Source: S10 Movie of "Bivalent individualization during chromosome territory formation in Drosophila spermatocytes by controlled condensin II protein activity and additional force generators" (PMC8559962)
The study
Before male meiosis, chromosome pairs move into separate regions of the spermatocyte nucleus, called territories. The authors use live imaging of fly testis cells to ask how this happens and what condensin II proteins, such as Cap-H2, do in it.

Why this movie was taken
It is one of the mutant recordings. It shows the nucleus of an early spermatocyte carrying Cap-H2cc1 (an in-frame deletion within the gene) over a deficiency that removes Cap-H2. Two fluorescent DNA-binding proteins (TALE lights) mark satellite repeats near centromeres: Green2/3 (green) binds the 1.686 satellite on chromosomes 2 and 3, and RedX (shown magenta) binds the 359-bp satellite on the X chromosome. Weak diffuse signal fills the nucleus. Single panel, maximum intensity projection of a z stack (29 planes, 800 nm apart), one stack every 60 s for about 6 h; clock in h:min:sec from the start of the movie. Scale bar 2 µm.

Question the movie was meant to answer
In this mutant, how do the labelled satellite regions behave over time in number, shape and position?

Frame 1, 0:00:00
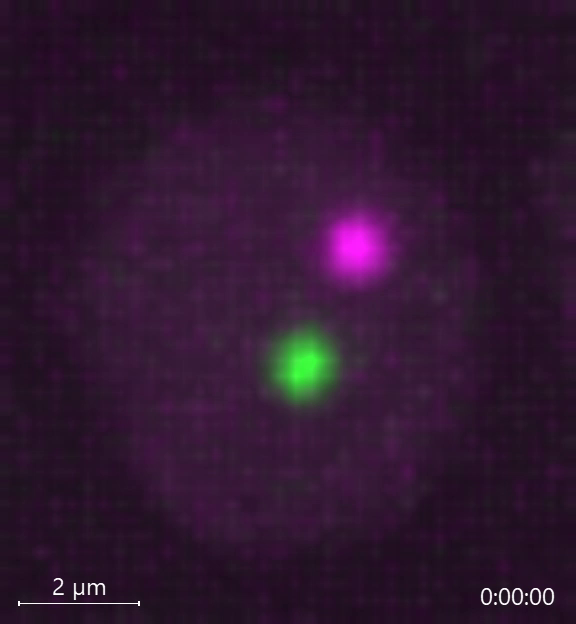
The nucleus of an early spermatocyte is in prolonged meiotic prophase, the period when chromosomes must be sorted for meiosis I. Fly males do this without crossovers. Homologs start out paired, while non-homologous chromosomes often also stick together through their pericentromeric satellite repeats. As the nucleus grows, the second- and third-chromosome bivalents and the X-Y pair normally withdraw into separate territories. Condensin II, which compacts chromatin by forming loops, is thought from earlier work to help break such associations. This cell carries only the mutant Cap-H2cc1 allele, so the movie tests how far separation proceeds when condensin II is impaired.

At the start, all the detectable 1.686 satellite lies in one compact focus about 1 µm wide. Four chromosomes (two 2s and two 3s) carry this repeat, so the homologs are probably paired and chromosomes 2 and 3 also associated, although overlap in the projection or unresolved loci could look the same. The X 359-bp satellite also forms one focus, as expected for a single X with its sister chromatids (if already replicated) held together. It lies about 2 µm away in projection, so the X repeat is already apart from the autosomal cluster. Unbound probe fills a nucleus roughly 6–7 µm across, consistent with an early stage before major growth.

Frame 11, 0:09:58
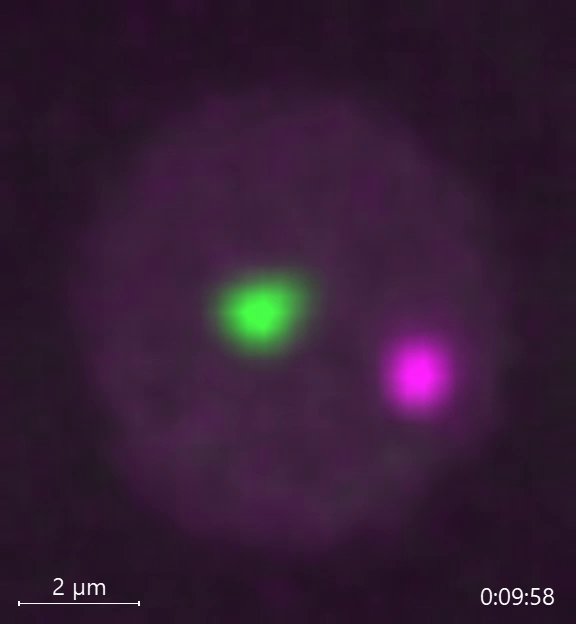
The chromosomes are shifting position quickly while their satellite associations largely hold. Over 10 minutes, the line joining the X satellite to the 1.686 cluster swings through almost 90°, with one small backtrack. Such coordinated turning suggests that the nucleus is rotating or the chromatin is moving within it. Microtubule motors rotate nuclei in the fly female germline, but without a fixed nuclear landmark this movie cannot identify the cause.

The X satellite stays a single compact focus and ends nearer the nuclear edge. Its projected distance from the 1.686 cluster grows from about 2 to 2.5–2.8 µm, mostly within 3 minutes; a tilt of their axis could explain this without true separation.

The 1.686 cluster changes from round to lopsided and stays so, probably because its loci have loosened or are now seen from another angle. It does not split. The clearer outline puts the nucleus at about 7 × 7.5 µm, slightly above the first estimate; this is not evidence of growth.

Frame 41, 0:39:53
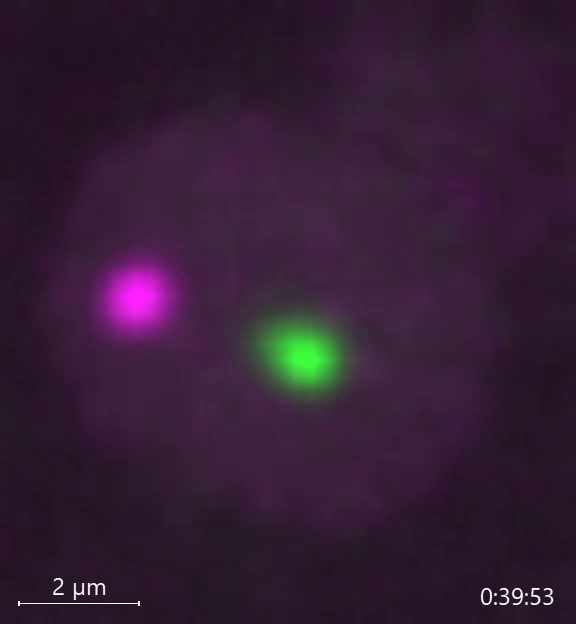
The chromosomes rock, then roll through depth inside this nucleus, while the satellite associations hold. The X satellite's direction from the 1.686 cluster swings on by about 75° by 0:18:57, with reversals of 30–60° within a few minutes, and then works its way back, 2.0–2.9 µm away. From about 0:30 it closes in, overlaps the cluster at 0:32:54–0:34:54 (about 0.9 µm between centres), and five minutes later lies 2.9 µm away on the opposite side, near the nuclear edge. The two loci move in opposite directions past the nuclear centre, which fits the nucleus or its chromatin rotating as a unit, with the X passing above or below the cluster. A brief real contact cannot be excluded in projection. The reversals suggest forces that change direction, and the wide swings in distance support the earlier view that tilt, not separation, explains the initial increase.

The X satellite remains a single compact focus. The 1.686 cluster becomes bilobed, then wedge-shaped and oval, and finishes more compact, so it probably contains at least two loosely joined loci seen from changing angles. It never splits, so chromosomes 2 and 3 show no lasting separation here.

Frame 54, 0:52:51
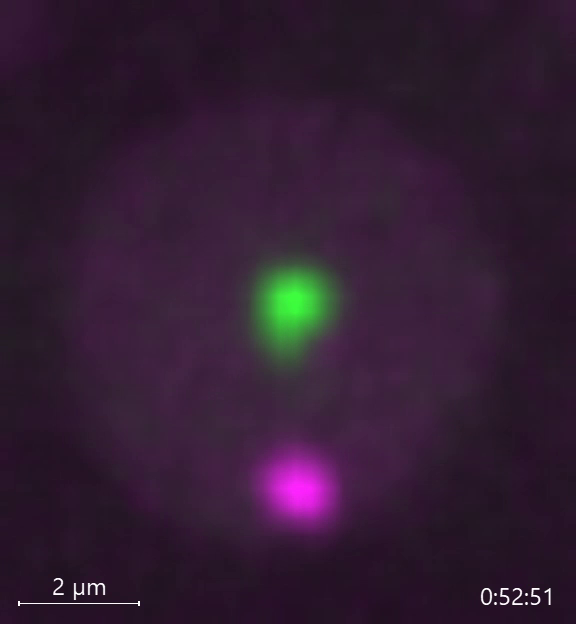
The chromatin keeps turning largely as a unit. In 13 minutes the X satellite sweeps about 110° around the 1.686 cluster, with slow phases between bursts, and ends near the nuclear edge while the cluster lies near the centre. The cluster's tapered end roughly follows this turn and keeps pointing toward the X side. Two separate landmarks turning together is stronger evidence for rotation of the whole nucleus or its contents than for the X wandering alone, although the driving force remains unknown. Projected separation dips to 2.2–2.4 µm at 0:40:53 and from 0:45:52 to 0:47:52 but is otherwise roughly 2.7–3.0 µm, which fits brief tilting, not approach and withdrawal.

The 1.686 repeats stretch into a teardrop with one dominant, brighter part and a weaker tail. That probably reflects unequal or partly loosened loci within one association, perhaps under slight tension. The tail never detaches, so chromosomes 2 and 3 still show no resolved separation. The X satellite stays single and compact, and the nucleus, about 7 µm across, has not measurably grown.

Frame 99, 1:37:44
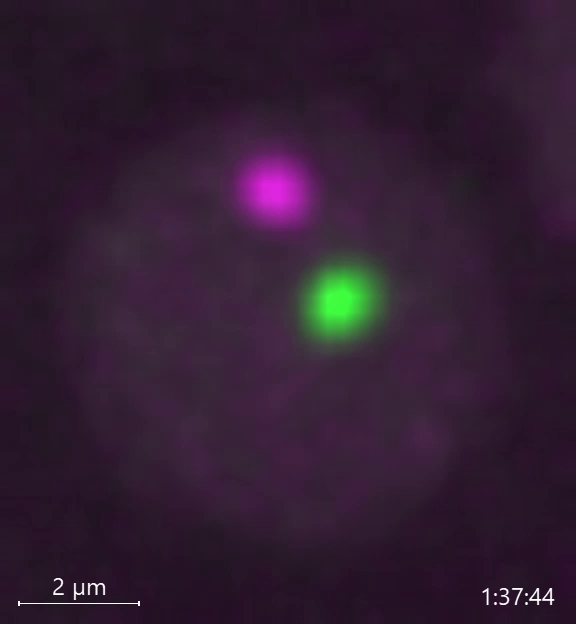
The chromatin keeps rolling through depth, and the autosomal association survives it. For half an hour the X satellite rocks on one side of the fairly central 1.686 cluster; then, between 1:23:46 and 1:24:46, it jumps about 3 µm and its direction from the cluster changes by about 100°, taking it to the other side of the nucleus. Projected separation falls from 3 µm to 1.2 µm at 1:10:48 and 0.9 µm at 1:15:47, recovers to 2.5 µm, falls again to about 1.0–1.2 µm at 1:29:45–1:31:45 and ends near 2.1 µm. Such repeated closing and reopening fits a tilting axis better than binding and release, although brief contact during the overlaps remains possible.

The 1.686 tail points at the X and draws out until it nearly reaches it at 1:09:48, but at 1:21:46–1:22:46 a faint extension points about 40° off the X direction. This weakens the earlier idea that the cluster and X turn as one rigid unit, and argues against a lasting pull on the tail straight toward the X. It probably is a loosely packed part of the repeat array, stretched or seen side-on. By the end the cluster is compact again, so the loosening did not lead to resolved separation of chromosomes 2 and 3. The X focus that briefly appears outside belongs to a neighbouring nucleus; this one still has one.

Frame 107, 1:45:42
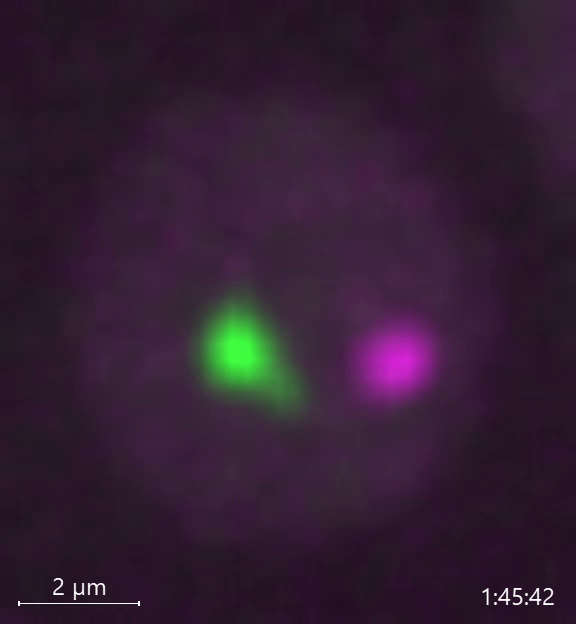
The chromatin makes another fast turn, and the pericentromeric 1.686 repeats open out again without coming apart. The X satellite travels around the nuclear periphery, so its direction from the autosomal cluster swings by about 120° in 8 minutes. Some 70° of that falls within two minutes (1:38:44–1:40:43), and the rest is slower. The cluster shifts in the opposite sense, across the nuclear centre, which again fits rotation of the nucleus or its contents. Projected separation goes from 1.8 to about 3.0 µm, then eases to 2.6 µm, as tilting would produce.

The cluster is compact during the fast turn, then from 1:42:43 grows a tail, at first toward the X but by 1:45:42 about 40° off that line. The tail is therefore probably a flexible, loosely packed part of the repeats, or a weaker locus tethered to the main mass. Its return suggests that the compact cluster at 1:37:44 may have been seen end-on, not truly recompacted. Chromosomes 2 and 3 remain unresolved; the X stays one compact focus.

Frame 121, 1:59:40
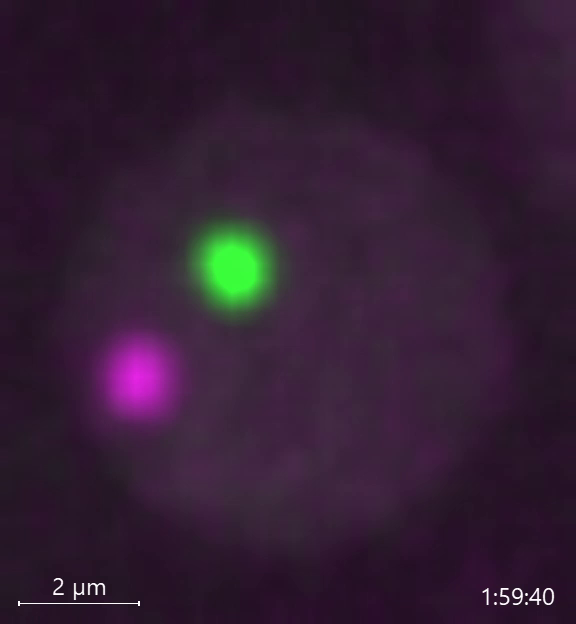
The chromatin makes another large turn, and the 1.686 repeats of chromosomes 2 and 3 close back into one compact mass. The X satellite crosses to the opposite side of the nucleus, so its direction from the autosomal cluster swings by about 130° in 14 minutes. After a small backtrack around 1:50:42, more than 50° of this falls within two minutes (1:52:41–1:54:41), and the turn then slows. Projected separation stays between 2.3 and 2.9 µm, so the X neither joins nor leaves the cluster.

The cluster's tail turns in the same sense but only about half as far, shortening until the cluster is merely tapered at 1:54:41. This fits a flexible part of the repeats carried along by rotation. By 1:57:40 the cluster is round and bright and stays so, either because its loci have drawn together or because they lie end-on; the earlier reversal favours caution. Chromosomes 2 and 3 remain unresolved, and the nucleus, still about 7.4 µm across, shows no clear growth.

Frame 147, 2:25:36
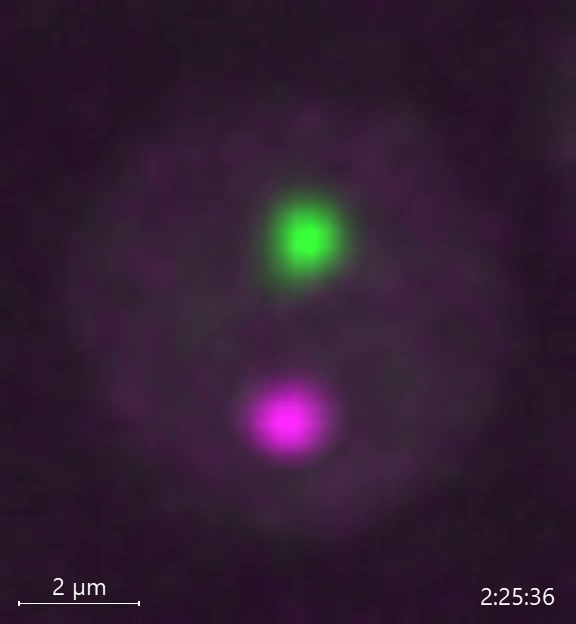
The chromatin makes nearly a full turn in uneven steps, with at least one large swing back, and the 1.686 association between chromosomes 2 and 3 survives it. The X satellite's direction from the autosomal cluster advances by about 325° net in 26 minutes. A burst of about 130° between 2:03:39 and 2:08:39 is followed by a slow phase, a forward swing of about 65° between 2:17:37 and 2:19:37, a recoil of similar size by 2:21:37, and a final advance of about 110° in four minutes, more than half of it in the last one. The cluster also shifts across the nucleus, mostly opposite to the X during the first burst, which fits rotation of the nucleus or its contents. Projected separation is mostly 2.3–3.3 µm but only 1.6–2.0 µm from 2:20:37 to 2:24:36, so the recoil is probably partly a tilt of the axis.

The round cluster at 1:59:40 regrows a tail by 2:03:39, so its compactness then was not lasting. Later the taper reappears roughly toward the X, vanishes during the close phase around 2:21:37 and returns slightly on the X-facing side. This favours a flexible extension sometimes seen end-on, although the cluster was also round at 2:08:39 with wide separation, so real retraction may contribute. The cluster never splits, and the X focus stays single.

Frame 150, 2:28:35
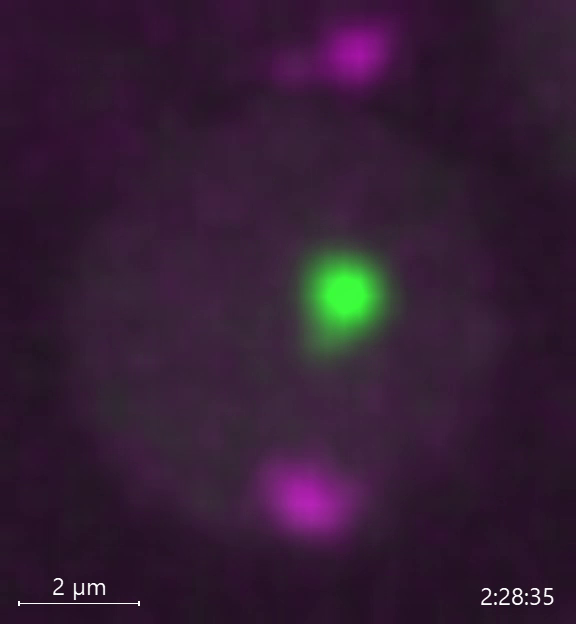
The turn has stalled, leaving the X pericentromere at the nuclear edge while the association between chromosomes 2 and 3 holds. The X satellite's direction from the 1.686 cluster changes by less than 10°. Projected separation rises from 3.0 to about 3.4 µm in the first minute, then stays there. Because both loci shift the same way across a stationary nucleus, a roll through depth could explain this, though some real separation is possible. Since projection only shortens distances, the loci are truly at least about 3.4 µm apart.

The X focus stays single but becomes slightly elongated, perhaps as its repeats spread near the envelope. The 1.686 tail is clearest at 2:26:36 and later weaker but still attached, pointing roughly toward the X. That fits the flexible-extension reading, and no second autosomal focus emerges.

The additional X-repeat signal outside this nucleus probably belongs to a neighbour; its shift of over 2 µm per minute suggests that chromatin there is also mobile.

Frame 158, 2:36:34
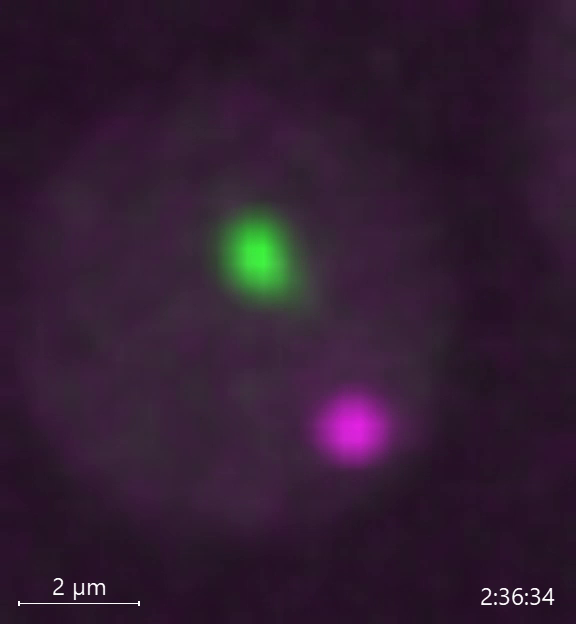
The chromosomes are now rocking back and forth, with the 1.686 association between chromosomes 2 and 3 unbroken. The direction of the X satellite from the 1.686 cluster swings about 35° between 2:29:35 and 2:31:35, recoils by roughly half that within a minute, pauses, then swings forward again to a net change of about 40°. Reversal suggests pushing forces that change direction, or elastic resistance, instead of steady one-way rotation. Projected separation stays at about 3.1–3.5 µm, so the late rise to 3.4 µm was not the start of progressive separation.

The autosomal tail shortens at 2:29:35, reappears and follows the X direction through the reversal, within roughly 20°, before fading by 2:35:34. That restores some support for the two loci turning together. Tension through connecting chromatin is possible, but no link is visible. The X focus is round again, so its earlier elongation was not lasting spreading. The nucleus remains about 7 µm across.

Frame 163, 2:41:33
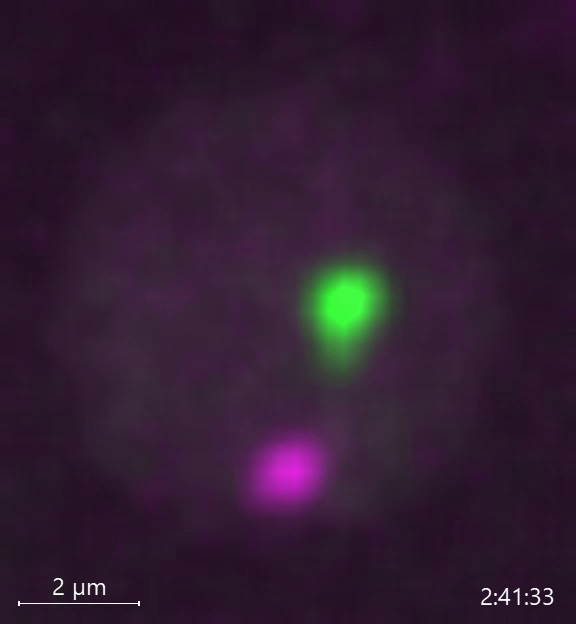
The chromosomes have resumed turning in one sense, and the association between chromosomes 2 and 3 turns with them, intact. After a still first minute, the X satellite's direction from the 1.686 cluster swings by nearly 50° in four minutes, without a recoil. Both loci circle the nuclear centre in the same sense, the X staying at the periphery. The autosomal tail also turns by about 50°, leading the X direction slightly at first and trailing it slightly by the end. Three features turning together strengthen the case for rotation of the whole nucleus or its contents, although the agreement is too loose to prove a rigid unit.

The tail, which had faded at 2:35:34, is visible again and clearest at 2:41:33, so that fading was not lasting compaction. It stays joined to the main mass. Projected separation holds at 3.2–3.4 µm, then eases to about 3.0 µm, as a modest tilt would produce. The X focus remains single, though slightly elongated at the end, and the nucleus is still about 7 µm across.

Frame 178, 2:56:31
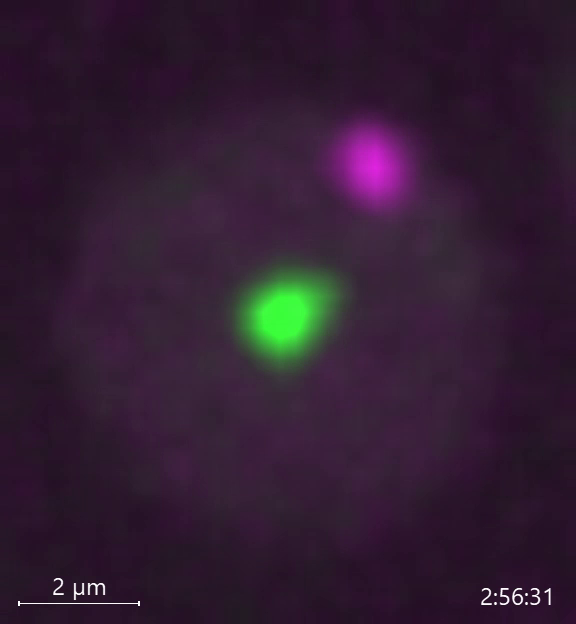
The nucleus or its contents roll through depth, carrying the X pericentromere from one nuclear edge to the opposite side while the association between chromosomes 2 and 3 holds. After little change to 2:43:33, the X satellite crosses about 3.6 µm in three minutes, passing close to the 1.686 cluster in projection (1.2 µm at 2:46:32). It reopens to 2.5 µm, dips to 1.9 µm at 2:49:32 and reaches 3.2 µm by 2:51:32. The cluster drifts only about 1 µm the opposite way, mostly after the X has crossed, as a roll with some internal give would produce; a brief contact is unlikely if their earlier separation of at least 3.4 µm persists in depth. The turn then gives way to rocking: the X direction recoils by about 20°, then swings forward by 35°.

The autosomal tail points toward the X before the roll, disappears at close approach, and reappears on the X-facing side by 2:51:32. This is good support for a flexible extension hidden when seen end-on, roughly aligned with the X, although it fades again at 2:53:31 despite wide separation, so some real flexing or retraction is probable. No second autosomal focus emerges, and the X stays single.

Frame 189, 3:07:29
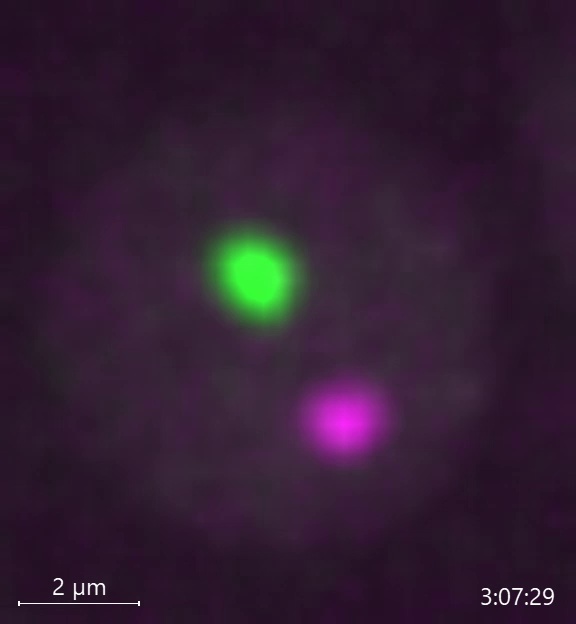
The chromosomes rock briefly, then swing round again, and the pericentromeric association between chromosomes 2 and 3 turns with them, intact. The X satellite's direction from the 1.686 cluster advances about 25° by 2:58:30, recoils about 10°, then turns steadily in the original sense, with about 40° in the last two minutes and roughly 115° net. The autosomal tail follows, even through the recoil, before shortening until the cluster is a simple oval still aligned with the X. This is among the clearer signs that both regions are carried by one movement of the nucleus or its contents, although a link between them could also align the tail.

Projected separation stays at 2.8–3.3 µm, so the X neither joins nor further withdraws. It ends less peripheral in projection, probably through tilt. The cluster dims at 3:03:30–3:05:29 but recovers by 3:07:29, so this is more likely changing depth between the optical planes than lost probe binding. No second autosomal focus emerges, the X stays single, and the nucleus has not clearly grown.

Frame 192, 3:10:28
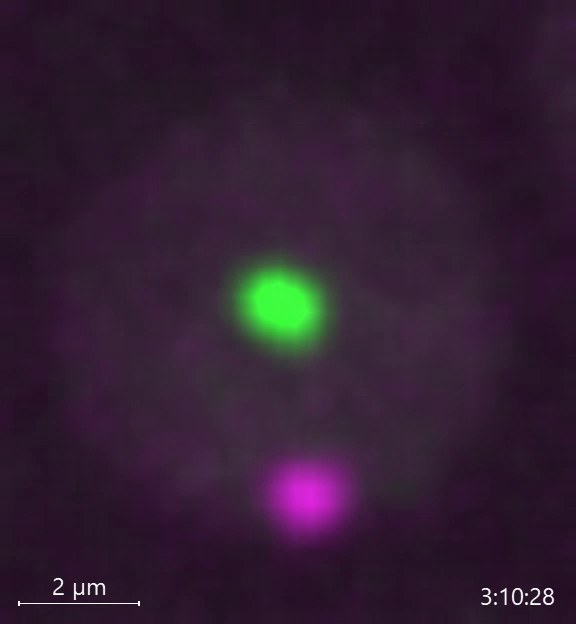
The chromosomes make one quick swing and a partial recoil, carrying the X pericentromere to the nuclear edge while chromosomes 2 and 3 remain associated. The X satellite's direction from the 1.686 cluster barely changes in the first minute, swings about 30° in the next, then falls back by roughly 10°. Projected separation rises from 2.8 to about 3.2 µm. That regains the range seen before, so it supports the earlier view that tilt had brought the X inward, and needs no new withdrawal.

The 1.686 cluster moves closer to the nuclear centre. It points roughly toward the X after the swing, but a minute later its long axis lies some 40° off that line. This weakens the idea of a rigid unit or a taut link: the autosomal repeats probably flex or twist somewhat independently. The X repeats extend a small side projection at 3:08:29, gone a minute later, so they too probably flex briefly without splitting.

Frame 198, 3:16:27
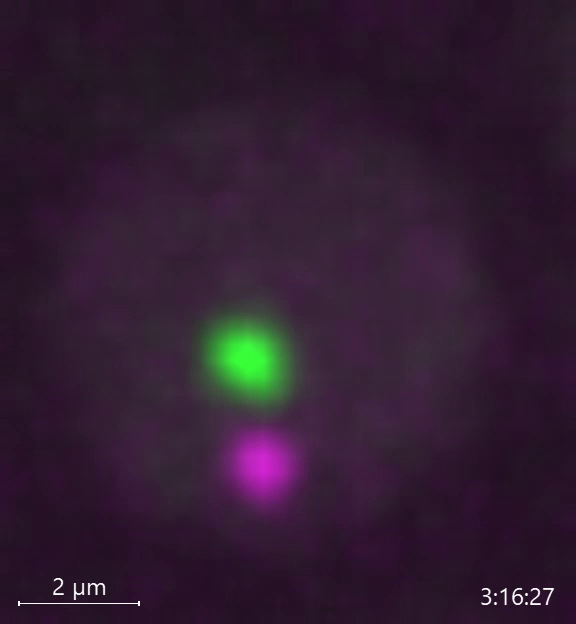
The chromatin rocks and then probably rolls through depth, bringing the X pericentromere near the chromosome 2/3 association in projection. The direction of the X satellite from the 1.686 cluster swings forward again, in the sense of the earlier turn, by about 20° by 3:12:28, then returns almost exactly to where it began, so this is an oscillation and not a continued turn. Projected separation holds at 2.7–3.0 µm until 3:14:28, then drops by about 0.8 µm within a minute and ends near 1.8 µm.

The X moves inward from the nuclear edge while the cluster moves off-centre toward it. Loci on different levels of a rolling nucleus would do this, though true approach cannot be excluded; the two remain visibly apart.

The cluster keeps a short taper, roughly toward the X, at 3:15:28 and 3:16:27, whereas earlier close approaches hid the tail. End-on viewing alone therefore does not explain its appearance, and flexing of the repeats probably contributes. The X focus elongates again at 3:13:28 and rounds up within a minute. Neither satellite splits.

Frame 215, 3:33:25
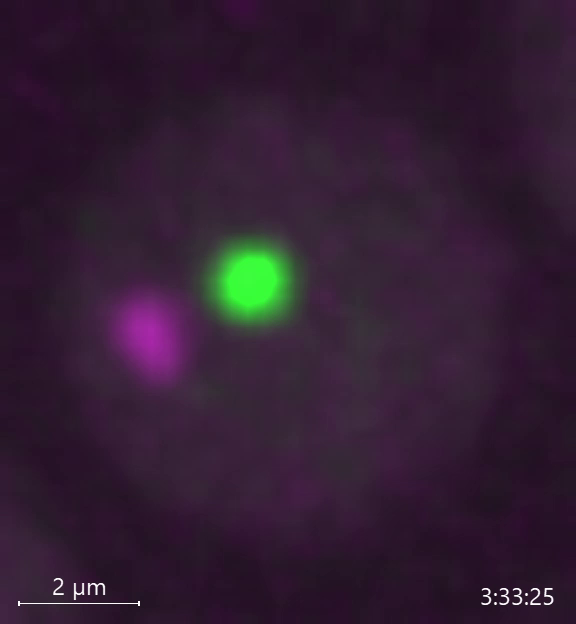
The chromatin makes a large turn, stalls, then swings partway back, and the association between chromosomes 2 and 3 survives both directions. The X satellite's direction from the 1.686 cluster sweeps about 150° by 3:22:26 at a projected separation of 1.6–1.8 µm, briefly overlapping the cluster's edge at 3:20:27 (1.1 µm) when the turn is fastest. The direction then holds for about six minutes while the separation opens to 3.1 µm by 3:25:26 and 3.4 µm by 3:28:25. It closes to about 1.9 µm as the turn reverses by nearly 80°, mostly after 3:30:25. The earlier approach was therefore not lasting association. Opposite movements of the two loci during the fast phases fit a rolling nucleus or its contents pushed by changing forces.

The autosomal repeats form a clear oval at 3:30:25, about 60–70° off the X direction, then round up by 3:33:25. This argues against a taut link to the X and favours flexing or twisting, with viewing angle contributing. The X focus is elongated and dimmer at the end, perhaps through local loosening or depth. Neither satellite splits.

